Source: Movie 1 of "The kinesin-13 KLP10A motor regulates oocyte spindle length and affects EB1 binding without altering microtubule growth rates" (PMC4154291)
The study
The authors lower the level of KLP10A, a motor that removes tubulin from microtubule ends, by RNAi or with a P-element mutant, and examine the meiosis I spindle and cortical microtubules in live oocytes.

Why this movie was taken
It belongs to the EB1 particle tracking in late stage 13 oocytes. EB1-GFP (shown in greyscale) mainly labels growing microtubule plus ends, so its particles are used to follow microtubule growth. The oocyte is probably wild type for klp10A; this is inferred from file order and apparent spindle size, and the matching klp10A RNAi movie cannot be fully excluded. Single panel showing one spindle, at the top left; the grey border and black area are empty. Images are contrast-enhanced (Gaussian blur subtracted and the difference added back). Sixty frames, 1 s apart, about 1 min. Acquired at 0.100 µm per pixel; the movie file may be rescaled. No clock or scale bar is visible in the supplied frames.

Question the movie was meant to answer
How do EB1-GFP particles behave within the meiosis I spindle over time?

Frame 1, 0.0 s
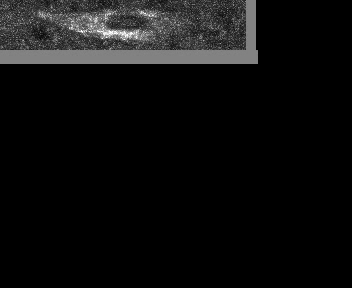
A Drosophila oocyte in late stage 13 has assembled its meiosis I spindle, and EB1-GFP marks where the microtubules are growing. This spindle has no centrosomes: in fly oocytes, microtubules form around the chromosomes and are then bundled and focused into two poles by motors and crosslinkers. The dark oval near the middle is most likely the compact chromosome mass (karyosome), which excludes EB1-GFP. Microtubules flank it on both sides, with the strongest signal along one flank, where many growing ends or densely bundled microtubules probably overlap.

From there one half-spindle tapers toward a pole and is filled with fine speckles. The other half is much fainter, perhaps because it tilts out of the focal plane, so its pole cannot be placed with confidence.

EB1 binds the newly added, GTP-like tubulin at a growing end and leaves as that lattice matures, so a moving particle should report a growing tip. KLP10A removes tubulin from microtubule ends, and the study asks how losing it changes the spindle; this oocyte probably shows the normal behaviour. The spindle is already bipolar and elongated, but a single frame cannot separate true comets from weak lattice binding or noise, nor show direction of growth.

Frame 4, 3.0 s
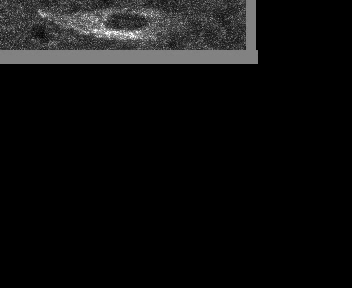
The spindle holds its architecture while the EB1-GFP along its microtubules keeps redistributing. Over these 3 s the karyosome-sized exclusion, the dense flank and the visible pole stay in place, yet the speckles in the half-spindle rearrange from one second to the next. That fits a steady state in which individual ends start and stop growing, and EB1 binds and leaves within seconds, without changing the spindle's overall shape. Detector noise adds to the flicker, though, and this interval is too short to give a direction of growth.

The clearest slower change is on the dense flank, where the EB1 signal on its poleward stretch fades while the part beside the karyosome stays strong. Fewer ends may be growing there, or they may have moved on toward the chromosomes. The EB1-rich patch on the opposite flank, toward the fainter half-spindle, keeps nearly the same total signal. At the visible pole, EB1 signal persists and by 3 s forms a thinner line running into the half-spindle's edge, probably a bundle lying more fully in the focal plane; a burst of growth cannot be excluded.

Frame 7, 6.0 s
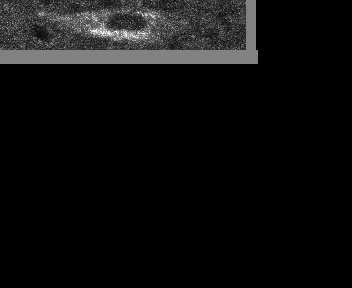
The spindle keeps its overall form while EB1-GFP shifts along the dense flank toward the chromosomes. The flank's poleward stretch keeps dimming, as does the edge joining it to the pole, while EB1 gathers beside the karyosome's pole-facing edge and ends more abruptly on its poleward side. This is what plus ends growing toward the equator would do, but loss of growth at one site and new growth at the other, or a slight tilt of the bundle, would look much the same. At the visible pole, the bright line seen at 3 s fades over successive seconds to a small spot by 6 s.

The patch on the opposite flank, toward the fainter half-spindle, declines only slowly, so it still behaves like a bundle whose ends are continually replaced. Speckles still change too much over these 3 s for their direction of growth to be settled.

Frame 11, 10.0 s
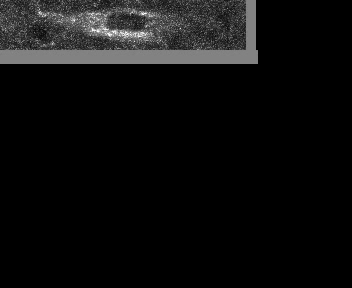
A growing end now appears to travel from the visible pole's side toward the chromosomes. Inside that half-spindle, a bright EB1-GFP speckle moves about 0.7 µm closer to the karyosome from 7 to 10 s, roughly 0.2 µm/s if the movie keeps its original pixel size. Taken together, the other speckles in this half-spindle shift the same way, as expected if minus ends sit toward the pole and plus ends grow to the equator. It is the first comet that can be followed, though neighbouring speckles cross its path.

The visible pole also brightens again, so the dimming there at 6 s was a fluctuation. At 9 and 10 s a short EB1 extension leaves it at an angle to the spindle axis while the line into the half-spindle brightens. This is probably a few microtubules splaying from a loosely focused acentrosomal pole, though a bundle tilting into focus could look similar.

Outside the spindle, EB1 spots appear below this half-spindle, one staying nearly in place from 8 to 10 s; they may mark cytoplasmic or cortical microtubule ends. The flanks still enclose the karyosome, so architecture holds.

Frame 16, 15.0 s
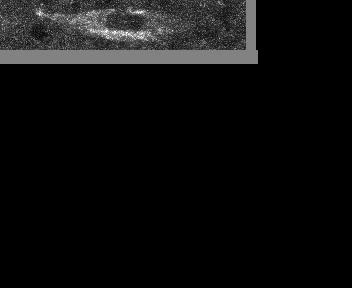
Growth rises at two places, the visible pole and the flank opposite the dense one. The pole's EB1-GFP becomes its brightest so far at 13 to 15 s, with the angled extension kept until 14 s before the focus turns more compact. On the opposite flank, a short patch beside the karyosome brightens strongly from 11 s and begins to shift away from the visible pole, while a gap separates it from the rest of that flank by 15 s. Many ends are probably growing together there along one bundle, although a bundle settling into focus could add brightness.

The comet in the visible half-spindle continues toward the chromosomes until 12 s, about 1 µm in all since 7 s, and then stays in place, as if growth there paused or new ends kept starting at that point.

On the side of the fainter half-spindle, the dense flank sends a thin tail past the karyosome from 12 to 14 s, and by 15 s separate patches lie beyond it, so that half is less empty than it first looked. No single spot can be followed along the tail. The spots outside the spindle fade by 12 s.

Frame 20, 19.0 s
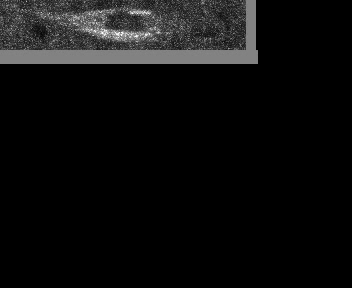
Growing ends along the flank opposite the dense one now advance toward the fainter half-spindle. The outer end of the EB1-GFP patch beside the karyosome moves outward between 15 and 19 s at roughly 0.2 µm/s, the same speed as the earlier comet in the visible half-spindle, while its inner end only fluctuates. That fits a group of plus ends from the visible half-spindle growing past the chromosomes. Fly oocyte spindles have a central array of antiparallel microtubules around the chromosomes [PMC5940148], so such overlap is expected here. The patch is too long to be one comet, and a bundle sliding could contribute.

The visible pole loses its EB1 focus: its spot shrinks through 17 s and is only diffuse by 18 to 19 s, yet the half-spindle stays speckled. As at 6 s, local growth may have paused or the pole may have left focus.

The outlying patches seen at 15 s largely fade, so the gain in the fainter half was mostly transient. The dense flank stays in place and the karyosome has hardly moved.

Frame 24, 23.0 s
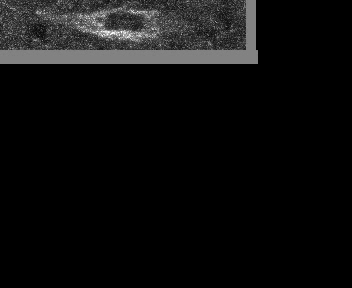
Growing ends on the flank opposite the dense one keep advancing toward the fainter half-spindle, which strengthens the directional change seen at 19 s. The front of the EB1-GFP signal reaches successive points along the flank at 20, 22 and 23 s, still at about 0.2 µm/s and without stopping. The patch breaks up at 21 s and is thinner and dimmer by 23 s, so the same group of ends is probably spreading along the bundle as they advance at different rates and some stop. Its inner end barely shifts and the karyosome does not move with it, which argues against sliding of the whole bundle.

In the visible half-spindle the speckles also move mainly toward the chromosomes, so both sets of ends fit microtubules whose minus ends lie toward the visible pole.

On the karyosome's pole-facing side, an EB1 cluster stays nearly in place from 21 to 23 s, more like repeated growth on one bundle than a travelling comet. The visible pole regains a small focus at 22 to 23 s, so its loss was again temporary.

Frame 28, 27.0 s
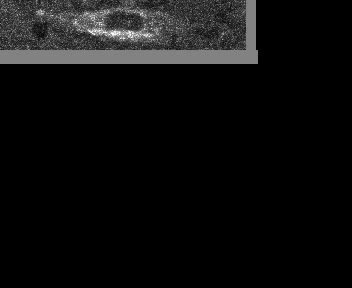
Growth on the dense flank now also advances toward the visible pole. EB1-GFP there reaches furthest from the chromosomes at 25 to 27 s, first as a thin line at 25 s and then as a stronger band whose poleward side keeps moving outward, while the part beside the karyosome stays bright. These ends run antiparallel to the chromosome-ward growth in the half-spindle. They probably belong to microtubules from the other half, or to ones started near the chromosomes, and the antiparallel central spindle of fly oocytes [PMC5940148] offers the tracks. The bundle coming into focus could add signal.

On the opposite flank, the outward-moving EB1 front goes on until about 27 s but dims as it travels, so by then the brightest remaining signal is a short segment beside the karyosome. From 13 s its front has covered about 3 µm, and its ends have probably stopped growing one after another.

The cluster on the karyosome's pole-facing side persists through 26 s, then becomes diffuse. At 26 to 27 s EB1 also gathers where the flanks converge, well short of the pole spot, which dims at 25 s and recovers by 27 s. Perhaps only a thin bundle spans that last stretch.

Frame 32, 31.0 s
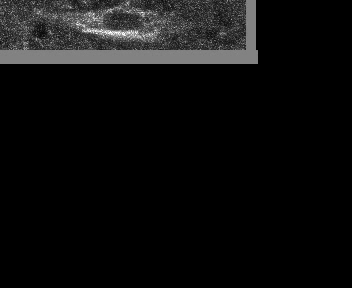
The dense flank keeps growing toward the visible pole, and this is now its clearest movement. From 27 to 31 s EB1-GFP on its poleward part shifts outward at roughly 0.2 µm/s, and by 31 s a thin EB1 line carries the flank toward the convergence. The spindle itself drifts the same way, but the karyosome exclusion shifts by only about 0.05 µm in these 4 s while the dark round body beside the pole, probably a vesicle or yolk granule, stays put. Drift is far too slow to explain the advance, so growing ends on antiparallel microtubules fit better, with a slight tilt into focus as a possible addition. In the half-spindle's interior, speckles meanwhile move toward the chromosomes.

The pole spot, clear through 29 s, dims at 30 s and is only diffuse at 31 s, another pause or focus change. The opposite flank shows a little new outer EB1 from 29 s, behind the front that had passed. The cluster beside the karyosome reappears at 27 to 28 s, then disperses.

A spot next to the dark body stays nearly in place from 28 to 30 s, perhaps a non-spindle microtubule end.

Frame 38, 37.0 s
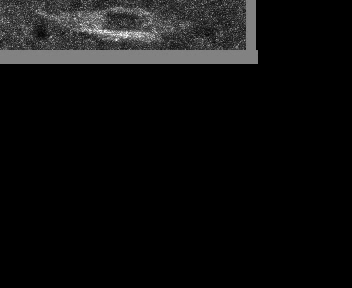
The dense flank resolves into at least two microtubule bundles. From 35 s its EB1-GFP broadens beside the karyosome, and by 36 to 37 s a thin strand hugging the chromosomes separates from a more diffuse outer band. They may be splaying as crosslinking between them changes, but a slight rotation or focus change could equally reveal bundles that were always there. Its poleward end is brightest at 32 to 34 s and weakens by 37 s, so that wave of poleward growth has largely run its course.

The visible pole regains its EB1 focus, clearest at 35 s, and by 37 s a thin line runs from it into the half-spindle. This fits renewed growth from the pole, and speckles within the half-spindle still move mainly toward the chromosomes, but none can be followed along the line itself. On the opposite flank, weak signal over the karyosome now tends to move toward the visible pole, the reverse of the earlier wave, so microtubules of both polarities probably share that flank too.

The spindle's slow drift continues: the karyosome shifts about another 0.1 µm poleward by 33 s and then pauses. Outside the spindle, an EB1 spot stays nearly in place until 34 s, then fades, probably on a cytoplasmic or cortical microtubule.

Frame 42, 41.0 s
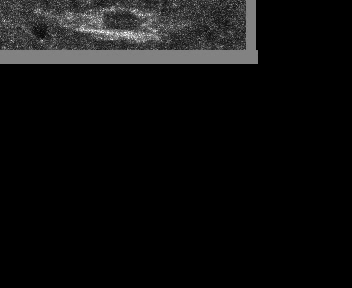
Growing ends now enclose the far side of the karyosome more fully. On the opposite flank, EB1-GFP beyond the chromosomes gathers from 38 s into an inward-slanting strand, clearest at 40 s, while diffuse signal persists between the two flanks. Microtubules there are probably converging toward the fainter half-spindle, as expected if it tapers to its own pole, though that pole is still not visible.

The dense flank keeps its inner strand and broader outer band through 41 s, which favours distinct bundles over a one-second fluctuation. Only the inner strand continues poleward, and its end is bright again by 41 s, so the weakening at 37 s was temporary.

The line from the visible pole fades after 38 s, leaving a weak focus, while speckles brighten partway into the half-spindle by 41 s. Speckles there still move mainly toward the chromosomes, so growth from the pole side continues, but no spot links the pole to this new signal. The karyosome shifts by less than 0.05 µm.

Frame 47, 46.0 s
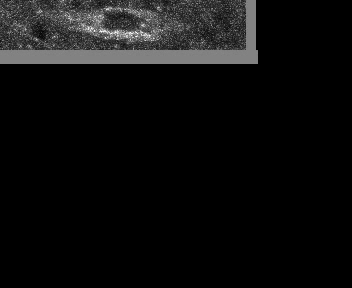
The spindle drifts further toward its visible pole while growth within the dense flank is redistributed. The karyosome moves about 0.15 µm poleward between 42 and 45 s, as far as in the previous 10 s or so, then stops; the flanks move with it, so the spindle probably shifts as a unit.

The dense flank's inner strand stays a nearly continuous EB1-GFP line through 44 s, with a dark gap below its poleward part. At 45 to 46 s it breaks into segments, and beside the karyosome it blends with the outer band. The two bundles I favoured at 41 s are therefore not steadily separable: they may be crosslinking again, or the inner one may carry fewer growing ends. One bright segment starts to shift poleward from 44 s, although the flank's extreme poleward end is dimmer by 46 s.

The opposite flank keeps a thin EB1 arc over the karyosome, while its outer patch, distinct at 43 to 44 s, becomes diffuse. The inward-slanting strand seen at 40 s is not maintained, which weakens it as evidence for a converging second pole. The visible pole has only weak, scattered signal by 46 s, yet half-spindle speckles still move mainly toward the chromosomes.

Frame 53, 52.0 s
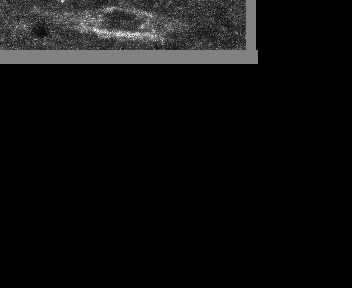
Growing ends on the dense flank again advance toward the visible pole. The bright EB1-GFP segment that began shifting at 44 s reaches the flank's poleward part at 47 to 49 s, moving at roughly 0.1 to 0.2 µm/s, and then fades. By 52 s the strongest signal is a band beside the karyosome, mostly because the poleward part has dimmed. Beside the karyosome itself, EB1 moves mainly the other way, past the chromosomes toward the fainter half-spindle, so this flank again carries growth in both directions.

The inner strand and outer band blur together and form mostly one band by 52 s, further evidence that their separation was temporary. Its outer end brightens and reaches slightly further toward the fainter half-spindle at 51 to 52 s. The karyosome exclusion is less sharply bounded from about 49 s, so a small focus change may contribute to the brightness changes, though less easily to the opposite movements.

The visible pole regains a focus at 47 to 50 s, slightly further out than before, then becomes diffuse. A bright spot outside the spindle at 51 to 52 s is of uncertain origin.

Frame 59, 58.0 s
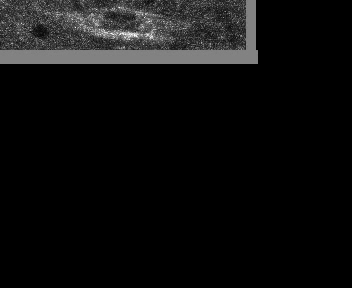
Growth on the dense flank now runs mainly past the chromosomes toward the fainter half-spindle, while the flank's poleward end loses EB1-GFP after 54 s. Beside the karyosome the signal moves away from the visible pole, and at the flank's far end it moves back toward the chromosomes. Ends from the two halves therefore seem to meet just beyond the karyosome, as an antiparallel overlap would allow.

The spindle may also sit at a slightly different focus or tilt. Faint signal occupies the side of the karyosome exclusion facing the dense flank, most obviously at 58 s, though the exclusion's size fluctuates from second to second. Microtubules passing over or under the chromosomes could supply it; chromosome compaction within a few seconds is much less likely.

Beyond the karyosome, the strand on its far side gives way to diffuse EB1 after 55 s. By 56 to 58 s the opposite flank continues as a thin line into the fainter half-spindle, which supports a tilted half that was mostly out of focus, though its pole remains unseen. The visible pole has no clear focus by 58 s, yet speckles in its half-spindle still move mainly toward the chromosomes.

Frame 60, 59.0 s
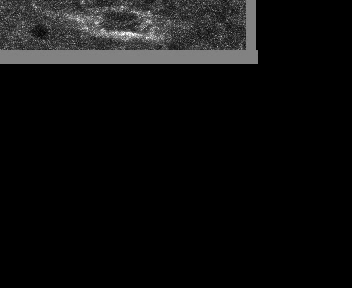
The spindle ends the minute with the same architecture it began with, while EB1-GFP keeps redistributing along it. The karyosome exclusion again fills most of the space between the flanks, so any change in focus or tilt around 58 s was brief, or partly fluctuating signal over the chromosomes. Growing ends remain most concentrated on the dense flank beside the karyosome.

The visible pole regains a small EB1 focus, and signal strengthens partway into its half-spindle, but a gap between the two means growth from the pole itself cannot be traced. On the opposite flank, the thin line into the fainter half is no longer distinct, which weakens it as evidence for a tilted half-spindle; EB1 gathers instead at the karyosome's far side.

Together, the frames fit a stable bipolar spindle whose individual ends turn over within seconds. Ends in the visible half-spindle grow mainly toward the chromosomes, while the flanks around the karyosome carry growth both ways, at about 0.1 to 0.2 µm/s. How much of this depends on KLP10A cannot be told from this oocyte alone.

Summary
In this late stage 13 oocyte, microtubules form a meiosis I spindle without centrosomes around the karyosome, which excludes EB1-GFP. In fly oocytes, motors and crosslinkers bundle these microtubules and focus their minus ends into poles; EB1 mainly marks growing plus ends. For about a minute the spindle kept its form: two flanks around the chromosomes, one visible pole and a fainter opposite half. Within it, EB1 moved in both directions. Speckles in the visible half-spindle moved mainly toward the chromosomes throughout. On the opposite flank, a wave of EB1 travelled about 3 µm away from the visible pole from 13 to 27 s and dimmed as it went. The dense flank stayed strongest beside the karyosome but sent growth poleward, most clearly around 21–34 s and 44–49 s, and looked split at 36–41 s before blending again. The pole focus was brightest at 13–16 s, clear at 0 and 27–29 s, weak at 46 s and small at 59 s. This fits persistent bundles of mixed polarity whose individual ends turn over quickly, although noise and focus changes contribute.

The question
EB1-GFP particles move both poleward and equatorward, which is also what the authors' movie caption states. The directions differ by place. In the interior of the visible half-spindle, motion is mainly toward the chromosomes, and one comet was followed for about 1 µm from 7 to 12 s. In the fainter half the weaker motion also runs toward the chromosomes, so it fits growth from the unseen pole. Along the dense flank both directions occur together, as expected where antiparallel microtubules overlap in the fly oocyte's central spindle [PMC5940148]. Typical speed is about 0.15–0.2 µm/s if the file keeps 0.1 µm per pixel. Spindle drift is more than ten times slower and cannot produce it. Most single particles are still too noisy to give lifetimes.

The matching klp10A RNAi movie also shows both directions, at a similar speed. Its spindle is broader and gappier, without one sharp pole in view, and motion on its two sides tends outward from the chromosomes instead of inward. With one oocyte of each kind and different focal planes, that cannot be assigned to KLP10A.

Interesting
1. The spindle drifts slowly. The karyosome moves about 0.5–0.6 µm toward the visible pole, mostly between 13 and 45 s, and the pole focus also shifts outward and sideways by about 0.5 µm, while the nearby dark body moves far less. Whole-spindle movement or rotation is likely; tracking both poles, chromosomes and cortex in 3D would test it.

2. The two flanks carry growth in waves. Many ends seem to advance together along one bundle for 10–15 s, then stop. Shared nucleation along existing microtubules could explain this, since augmin supports microtubule assembly near fly oocyte poles [PMC3681601]; confidence in that cause is low. Imaging EB1 with an augmin subunit would test whether waves start at augmin-rich sites.

3. The pole focus fades and returns, with weak signal between it and the half-spindle. Growth may start there intermittently, or the pole may be loosely held and leave focus; confidence is low to moderate. Imaging EB1 with tubulin and a pole marker such as Msps or D-TACC, in fast z-stacks, would distinguish these.

4. One flank carries more EB1 throughout. It could have more growing ends, perhaps from both halves, or simply lie better in focus; the asymmetry is clear, its cause is not. The EB1-to-tubulin ratio in 3D, across many oocytes, would tell.

